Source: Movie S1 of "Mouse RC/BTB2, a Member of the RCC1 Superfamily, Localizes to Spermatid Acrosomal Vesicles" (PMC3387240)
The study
The authors characterise mouse RC/BTB2, a little-studied protein with RCC1 domains in its N-terminal part and a BTB domain in its C-terminal part. They examine its expression in tissues and developing male germ cells, and use GFP fusions in cultured cells to study where the protein and its domains localise.

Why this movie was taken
It follows the full-length protein over time in living cells, to complement images of fixed cells. Chinese hamster ovary (CHO) cells were transfected with full-length RC/BTB2 in pEGFP-C1. Green is the GFP-tagged RC/BTB2; the grey relief image looks like transmitted light (not stated in the paper). There is no marker for the nucleus or any other organelle. Single panel, spinning disc confocal, 63x objective, 37°C and 5% CO2. Imaging began 16 h after transfection, one image every 10 min; the printed clock (h:min:s) runs from 0 to about 5 h 30 min. Some frames in the file are repeats. No scale bar.

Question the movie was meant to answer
Where in the living cell is GFP-tagged full-length RC/BTB2, and does its distribution or appearance change over time?

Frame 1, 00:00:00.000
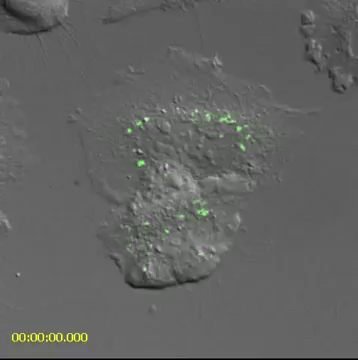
CHO cells, fibroblast-like ovary cells that spread flat on the substrate, are making mouse RC/BTB2 from a plasmid, with GFP fused to the protein's N-terminus. The two domain types suggest different destinations: RCC1 itself is a chromatin-bound exchange factor for the GTPase Ran, whereas BTB domains in other proteins mediate self-association and often recruit partners such as cullin-3 ubiquitin ligases. The movie asks where the full-length protein settles in living cells and whether it stays there.

Sixteen hours after transfection, GFP-RC/BTB2 is already concentrated in discrete cytoplasmic bodies, with little diffuse signal at this display setting. In the broad upper part of the spread, granular cell mass, the bodies form an arc around a smoother central area that contains rounded relief features. This is probably the nucleus, which would make the arrangement perinuclear. Only a very weak haze, absent over neighbouring cells, and one small spot near the border overlie it, so the nucleus holds no concentration of the protein. More bodies are scattered in the thicker lower part, which may be a second, touching or overlapping cell.

The bodies vary in size and some are clustered, as expected of vesicles, endosomes or Golgi elements. Aggregates of overexpressed, self-associating protein could look the same, and without an organelle marker one frame cannot separate these possibilities.

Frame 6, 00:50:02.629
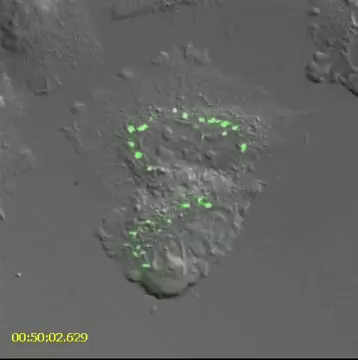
GFP-RC/BTB2 accumulates in discrete bodies beside the probable nuclei, even as the cell edges remodel. In the upper cell, the area of bright signal more than doubles by 50 min. The rounded relief features persist inside the smooth area, as nucleoli would, strengthening its reading as a nucleus. Bodies still line its border, with extra ones appearing along one side and its lower corner from about 30 min. Over its interior lie only a faint haze and a small body just inside the border, which could sit above or below the nucleus.

In the lower part, initially scattered bodies become a curved band from the persistent cluster to the flank, skirting a smoother region. This is probably a second nucleus, favouring two adjoining cells. Meanwhile smooth bulges, probably blebs or ruffles, come and go at the lower cell's margin.

Bodies that hold their place while the edge reshapes are probably anchored near the nucleus, perhaps as organelles gathered on microtubules, though crowded aggregates could do the same. Ten-minute sampling would miss brief transport. Newly made fusion protein is the likeliest source of the rising signal, although recruitment from the dim pool or a focus shift could contribute.

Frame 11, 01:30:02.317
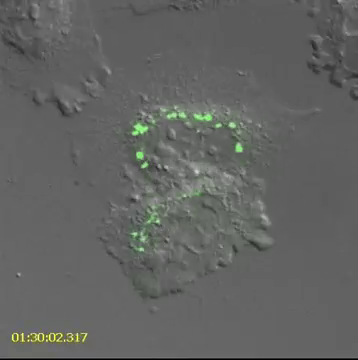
GFP-RC/BTB2 bodies in the upper cell grow and draw together while staying along the border of the probable nucleus. Their bright area increases by more than half over these 40 min, so protein is being added as well as rearranged. Separate bodies at one corner join into a lobed cluster by about 1 h 10 min, the row along the top becomes fewer, broader clumps, and a lower body shifts up toward its neighbour. On the opposite flank an isolated body more than doubles in area without a visible merger. This refines the earlier picture of anchored bodies: they stay perinuclear but move along the border. Vesicles might be docking or fusing, or aggregates coalescing through BTB self-association, while each takes up more protein; true fusion cannot be told from touching here.

The lower cell follows a different course, with no comparable rise in signal. Its compact cluster thins into a faint line, while finer bodies gather into a patchy group at the flank. Its large marginal bulge persists until 1 h 20 min, then gives way to a flatter, wider edge, probably through bleb retraction and spreading. The smooth region there extends nearly to that edge without a clear nuclear outline, weakening its identification as a second nucleus. Focus or cell-thickness changes could contribute to the fading.

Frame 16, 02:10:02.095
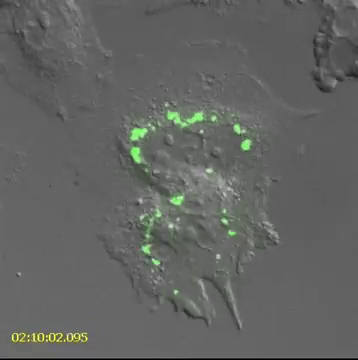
GFP-RC/BTB2 accumulates in fewer, larger perinuclear bodies in the upper cell, and signal rises in the lower cell too. Bright area in the upper cell grows by about half in 40 min, so joining alone cannot explain the larger bodies; the lone body on one flank doubles while still separate. On the other flank, two bodies have joined by 1 h 50 min, and the row along the top becomes a nearly continuous, bent chain by 2 h. In the lower cell, the faint line shortens from 1 h 50 min and rounds up into one bright clump by 2 h 10 min, so the earlier thinning was not a lasting loss of protein. The patchy flank group becomes a strand linking brighter bodies, while new ones appear across the smooth region. Bodies on both sides revive its reading as a second nucleus.

Continued synthesis probably feeds bodies that also come together, either as membrane compartments clustering along microtubules or as self-associating protein coalescing; the linking strand suggests a tubule or track without proving either. A small body near the lower margin shows that not all signal is perinuclear.

The lower cell also extends a wedge-shaped protrusion by 1 h 50 min that narrows and lengthens into a spike by 2 h, probably through actin-driven spreading followed by retraction of its sides.

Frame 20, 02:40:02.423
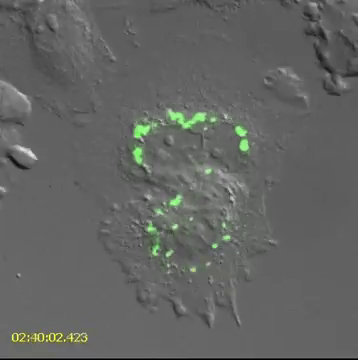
GFP-RC/BTB2 bodies in the lower cell move inward and arrange into a broken ring, while those in the upper cell largely hold their place. The small body near the lower margin is probably the one seen farther inside the cell by 2 h 20 min, ending at the ring's lower border. Others on both flanks shift inward more gradually. The flank strand dims, brightens, then shortens to two bodies with a faint link. The ring strengthens the case for a second nucleus, although a few bodies still overlie the smooth region, perhaps above or below it.

The marginal body's largest inward step is only about a seventh of a nuclear width in 10 min. Dynein in other cells runs at about 1 µm/s for a few seconds (PMC13016606), so brief motor runs would be invisible at this sampling. Such runs between long pauses could produce the net drift, as could slow cytoplasmic flow, and cargo identity remains open.

In the upper cell, signal still rises but more slowly than before. Two flank bodies draw close enough to almost touch, but the chain keeps its shape. The nuclear area still shows only a weak haze and a small body just inside its border. The perinuclear arrangement there is now more stable than in the first 2 h, even as the lower cell's margin keeps remodelling into short lobes and spikes.

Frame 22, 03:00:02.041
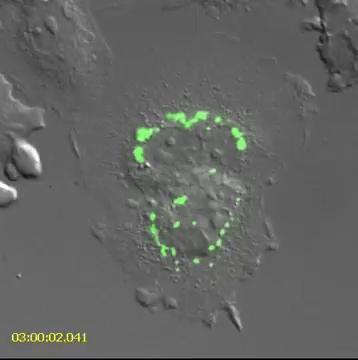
GFP-RC/BTB2 bodies in the lower cell line up more closely along the border of the smooth region, turning the broken ring into a clearer U. On one flank, scattered bodies form a beaded row by 2 h 50 min; on the other, the two faintly linked bodies become part of a continuous, brighter curved strand by 3 h. Bright signal in this cell rises by over 40% in 20 min, much of it in the strand. This arrangement supports a second nucleus, although two small bodies still overlie its interior.

The strand's earlier shortening was therefore reversible. That would suit a flexible membrane tubule or bodies sliding along a shared microtubule, but it does not exclude protein aggregates: in COS-7 cells, aggresomes of a GFP fusion put out and retract bead-like strings through microtubule-dependent movement (PMC1090566).

In the upper cell, where total signal barely changes, the two nearly touching flank bodies make contact by 3 h but stay distinguishable, while the chain holds its shape.

Neighbouring cells without detectable GFP also remodel, one flattening its bulges and then showing large rounded ones again. Such edge activity, probably blebbing, therefore need not result from GFP-RC/BTB2.

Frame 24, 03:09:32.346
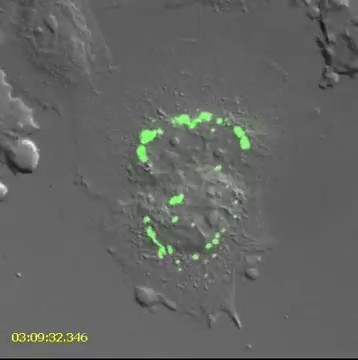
GFP-RC/BTB2 bodies move with the perinuclear cytoplasm as a group, by only a small fraction of a nuclear width. In the upper cell, the chain and both flank clusters shift sideways together with the nucleolus-like features, while the two clumps on the flank opposite the paired bodies close their gap until they almost touch. In the lower cell, most bodies shift the opposite way. Opposite shifts cannot be stage drift, and a speck on the substrate stays put. The upper bodies are therefore probably mechanically coupled to the nucleus or its surrounding cytoskeleton. Two cells sliding past each other could explain this, as could slow rotation within one binucleate cell, since no clear boundary separates the halves.

Within the lower group, the beaded row draws closer together, and the uppermost body of the opposite strand stands slightly apart, while the strand's thin link persists. Such links neither prove nor exclude a membrane tubule.

Both nuclear regions stay largely free of detectable signal. The lower margin keeps remodelling, with a rounded, bleb-like bulge appearing on one flank.

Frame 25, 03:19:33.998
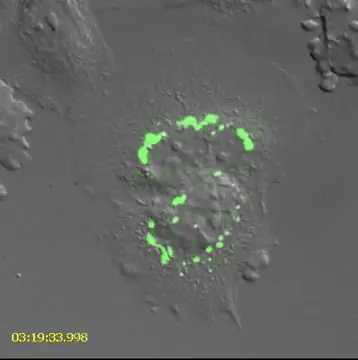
GFP-RC/BTB2 bodies around both nuclear regions now shift mostly in the same direction, while the substrate speck stays put. Upper-cell bodies again move with the nucleolus-like features and keep their order, supporting mechanical coupling to the perinuclear cytoplasm. The opposite shifts seen earlier have not continued, so small, fluctuating cytoskeletal pulls or intermittent sliding of the two halves fit better than steady rotation.

The two clumps on one upper flank now join at a narrow neck, while the chain and the other flank pair keep their shapes and contacts. Bright signal in the lower cell rises further, mainly in the strand, while the upper cell's total stays level, so protein is still accumulating there or coming into focus. The link in the lower strand bends but still joins its end bodies. Such flexibility suits a tubule, but a bent microtubule track or a deformable protein aggregate could do the same. The beaded row opposite loosens, so its earlier tightening was reversible.

The lower margin loses its rounded bulge, while the bulges on the right flank enlarge. A GFP-negative neighbour also loses its large bulge as others bleb, consistent with rapid bleb turnover independent of the fusion protein.

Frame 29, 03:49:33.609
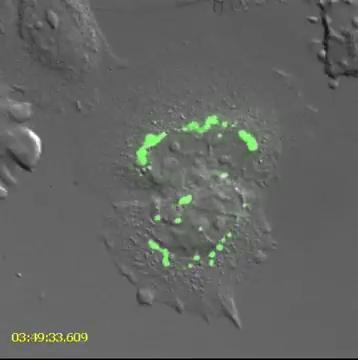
GFP-RC/BTB2 bodies in the lower cell continue to gather at the border of the probable second nucleus. Small outlying bodies just beyond the ring draw in stepwise, leaving fewer outliers and a tight pair on the border by 3 h 50 min. The body above the linked strand moves further from it, toward the smooth region. Such individual inward moves, within a mostly stable ring, would suit intermittent dynein-driven transport, though cytoplasmic flow could also carry aggregates.

The strand loses its side branch by 3 h 30 min, contracts into a kinked form, then partly straightens with its link intact. In the upper cell, the two flank bodies lose the notch between them and become one smooth rod, suggesting closer merging than simple contact. Membrane fusion or protein coalescence could do this, as could overlap below the resolution limit. The large clumps otherwise hold their places, and neither cell's bright signal grows further, so rearrangement now outweighs accumulation. Both nuclear interiors remain largely free of detectable signal.

The lower cell's right-flank bulges flatten while its left edge spreads and forms a new bulge; a GFP-negative neighbour blebs more strongly.

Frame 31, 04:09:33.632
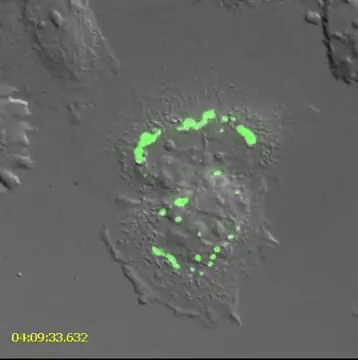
The lower cell's GFP-RC/BTB2 bodies rearrange along the border of the probable nucleus instead of gathering further. The linked strand loses its kink by 4 h and slides toward the bottom of the ring, still joined. The recently formed tight pair opens out, with one spot becoming two that drift slightly outward, and the beaded row develops a gap after 4 h. A small body near the persistent clump moves closer to it. Inward movement is therefore not one-way: bodies sliding back and forth along microtubules would fit, though cytoplasmic flow could also carry aggregates.

In the upper cell, the flank rod stays smooth, favouring lasting merger. Its bodies and nucleolus-like features shift together, away from most of the lower group, so opposite movement recurs, as intermittent sliding of the two halves would produce.

By 4 h 10 min the lower cell's bleb gives way to a broad ruffled edge, probably through actin-driven spreading.

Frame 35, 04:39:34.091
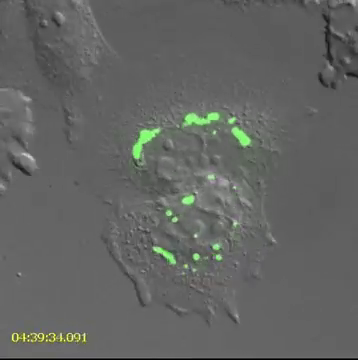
GFP-RC/BTB2 bodies around both probable nuclei tighten locally and take smoother shapes, with no further rise in total signal. The lower cell's linked strand stays dumbbell-like at 4 h 20 min, bends by 4 h 30 min, then becomes an almost even rod as its thin waist disappears. Protein redistributing along a tubule or two bodies merging would explain this better than separate cargo on a shared track, although a turn in orientation could also hide the waist. The opposite beaded row shortens to two main bodies side by side, with a faint spot between them and the next body along the border. The pair beside the persistent clump draws close without joining.

In the upper cell, the chain straightens and two small bodies beside it become one resolved spot by 4 h 40 min. The flank rod shifts toward the chain, so bodies also move individually within the perinuclear group. Both membrane clustering and BTB-driven coalescence remain possible.

The lower cell's broad ruffled edge breaks into a thick ridge and short spikes, probably reflecting local retraction.

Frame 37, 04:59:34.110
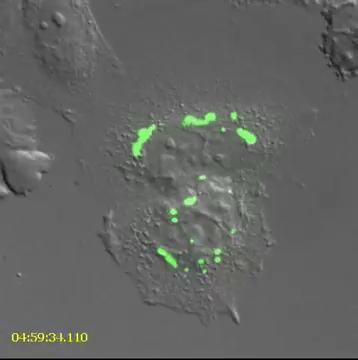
The GFP-RC/BTB2 bodies around both probable nuclei make small local adjustments, with no clear net gathering. In the upper cell, the flank rod turns and moves away from the chain, reversing its earlier approach, while a small body beside it also pulls away and rounds up. The rod keeps its length and smooth form, as joined material would, whether membrane or protein.

In the lower cell, the linked rod bends, then straightens with a slight waist returning. Its earlier smoothing may therefore have been orientation rather than complete merger, though the rod stays continuous. The close pair pivots without joining, so proximity alone does not produce merger over these 20 min. Reversible tugging on microtubules or cytoplasmic flow could explain these movements.

A rounded relief feature and curved boundary persist inside the lower ring, supporting a second nucleus. The margin's thick ridge largely flattens by 4 h 50 min, while a GFP-negative neighbour extends a large bleb-like bulge.

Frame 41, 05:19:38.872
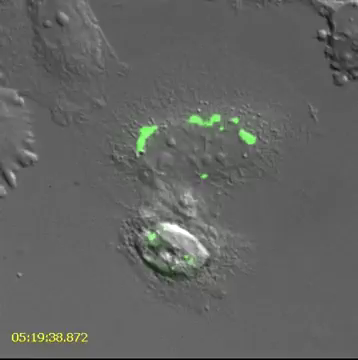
The lower cell abruptly contracts and rounds up between 5 h 10 min and 5 h 20 min, pulling most of its thick cytoplasm into a compact, steep-sided oval, with thin granular material around it and stretched cytoplasm toward the upper cell. Loss of adhesion with actomyosin contraction would produce this. It could be entry into mitosis, though no chromosomes can be made out, or injury, detachment or early death.

Its GFP-RC/BTB2 ring is lost in the same step: the rod, clump and row give way to two dimmer patches and a faint haze within the oval, with only about a quarter of the earlier bright area left. The bodies may have been dispersed, crowded together or lifted out of the confocal plane, so lower signal need not mean lost protein. Just before, the close pair had come into contact.

The upper cell stays spread and keeps its perinuclear arc, including the small body at the nucleus's lower border, so the perinuclear pattern outlasts its neighbour's collapse. Its clumps have shrunk slightly since 5 h, which bleaching, focus or net loss of protein could each explain. This independent behaviour makes the binucleate-cell alternative unlikely.

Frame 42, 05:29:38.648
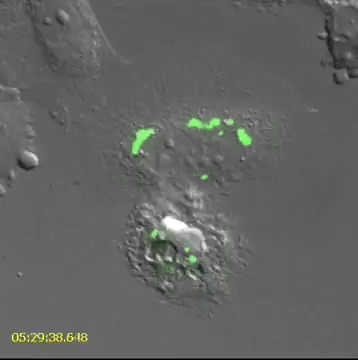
The rounded lower cell breaks up in outline instead of smoothing into a sphere. Its oval becomes an irregular, steep mass with a dark hollow, and the thin cytoplasm around it turns into coarse ridges and lumps. This makes normal mitotic entry less likely and favours injury or death with continued actomyosin contraction, although there is no viability marker and recording ends here.

The lower cell's two hazy GFP-RC/BTB2 patches resolve into small separate spots, two on each side of the mass. Some bodies therefore survived the contraction or re-formed, or came back into focus. Faint haze remains beneath them, which could be dispersed protein or out-of-focus light.

The upper cell keeps its perinuclear chain, clusters and lone lower body. Its flank rod turns slightly, and the nuclear area still carries only a weak haze and one small body just inside its border. Over 5.5 h, then, the protein remains mainly in cytoplasmic, perinuclear bodies that grow, gather and rearrange. Bright area in the upper cell rose about sevenfold by 4 h 10 min and then fell by about a quarter. Whether the bodies are membrane compartments or aggregates stays unresolved.

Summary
Two adjoining CHO cells hold GFP-RC/BTB2 mainly in cytoplasmic bodies beside their probable nuclei. At 0 h the bodies are mostly small and separate. Signal then accumulates: bright area in the upper cell grows more than fivefold by 2 h 10 min and about sevenfold by 4 h 10 min, as bodies enlarge individually and join into large clumps and a chain along the nuclear border. Two flank bodies touch by 3 h and form one smooth rod by 3 h 50 min; two clumps on the other flank join by 3 h 20 min. The arc persists to 5 h 30 min, about a quarter smaller than at its peak.

The lower cell's bodies are mostly smaller and more mobile. They move inward into a broken ring by 2 h 40 min, nearly double in bright area by 3 h 20 min, then slide, separate and regroup. One strand shortens, bends and straightens repeatedly. Microtubule transport could contribute, but so could cytoplasmic flow. Continued synthesis probably supplies protein, and clustering of membrane compartments or coalescence of self-associating protein could both explain the joining.

Between 5 h 10 min and 5 h 20 min the lower cell contracts and its ring is lost. A few bodies are visible at the end, while the upper cell stays spread.

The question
The movie answers partly. GFP-RC/BTB2 lies mainly in discrete, perinuclear cytoplasmic bodies, with no concentration inside the upper nucleus (0 h, 2 h 10 min, 3 h 20 min, 5 h 30 min). Only a weak haze and a small body near the border overlie it. Its appearance does change: many small bodies become fewer, larger clumps and rods with more total signal, mostly during the first 2 to 3 h in the upper cell and more reversibly in the lower one (compare 0 h, 2 h 10 min and 4 h 40 min). The late change in the lower cell accompanies its collapse.

The nuclei are inferred from relief and the haze has no depth information, so some nuclear protein cannot be excluded. The brightest bodies saturate the display, so the sevenfold rise is approximate. Organelle identity, true fusion and the behaviour of untagged protein remain open, with only two expressing cells followed.

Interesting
1. The bodies enlarge and form rods, including a flexible strand. A review cites RCBTB2 at the Golgi and centrosome in mammalian cells (PMC13528207), which makes Golgi-like membrane plausible. Yet aggresomes of another GFP fusion also grow beside the nucleus and put out beaded strings along microtubules (PMC1090566), so shape and movement cannot decide. Golgi, endosome and aggresome markers, FRAP, electron microscopy and a BTB deletion would test this, with nocodazole for microtubule dependence and cycloheximide for the need for new protein.

2. The upper cell's arc lies mainly on the nuclear side away from its neighbour, and much of the lower ring also faces outward. Cell contact may orient the bodies, as it can orient centrosomes and Golgi in other cells. Confidence is low from one pair, and a lower-cell clump faces inward. Comparing isolated and paired cells on micropatterns, with centrosome labelling, would test it.

3. The lower cell abruptly contracts and then becomes irregular, which favours injury or death over normal mitosis, with moderate confidence. Overexpression, transfection or light stress could contribute; GFP-negative neighbours also bleb. GFP-only and unilluminated controls, with caspase, membrane-integrity and DNA markers, would separate these causes.

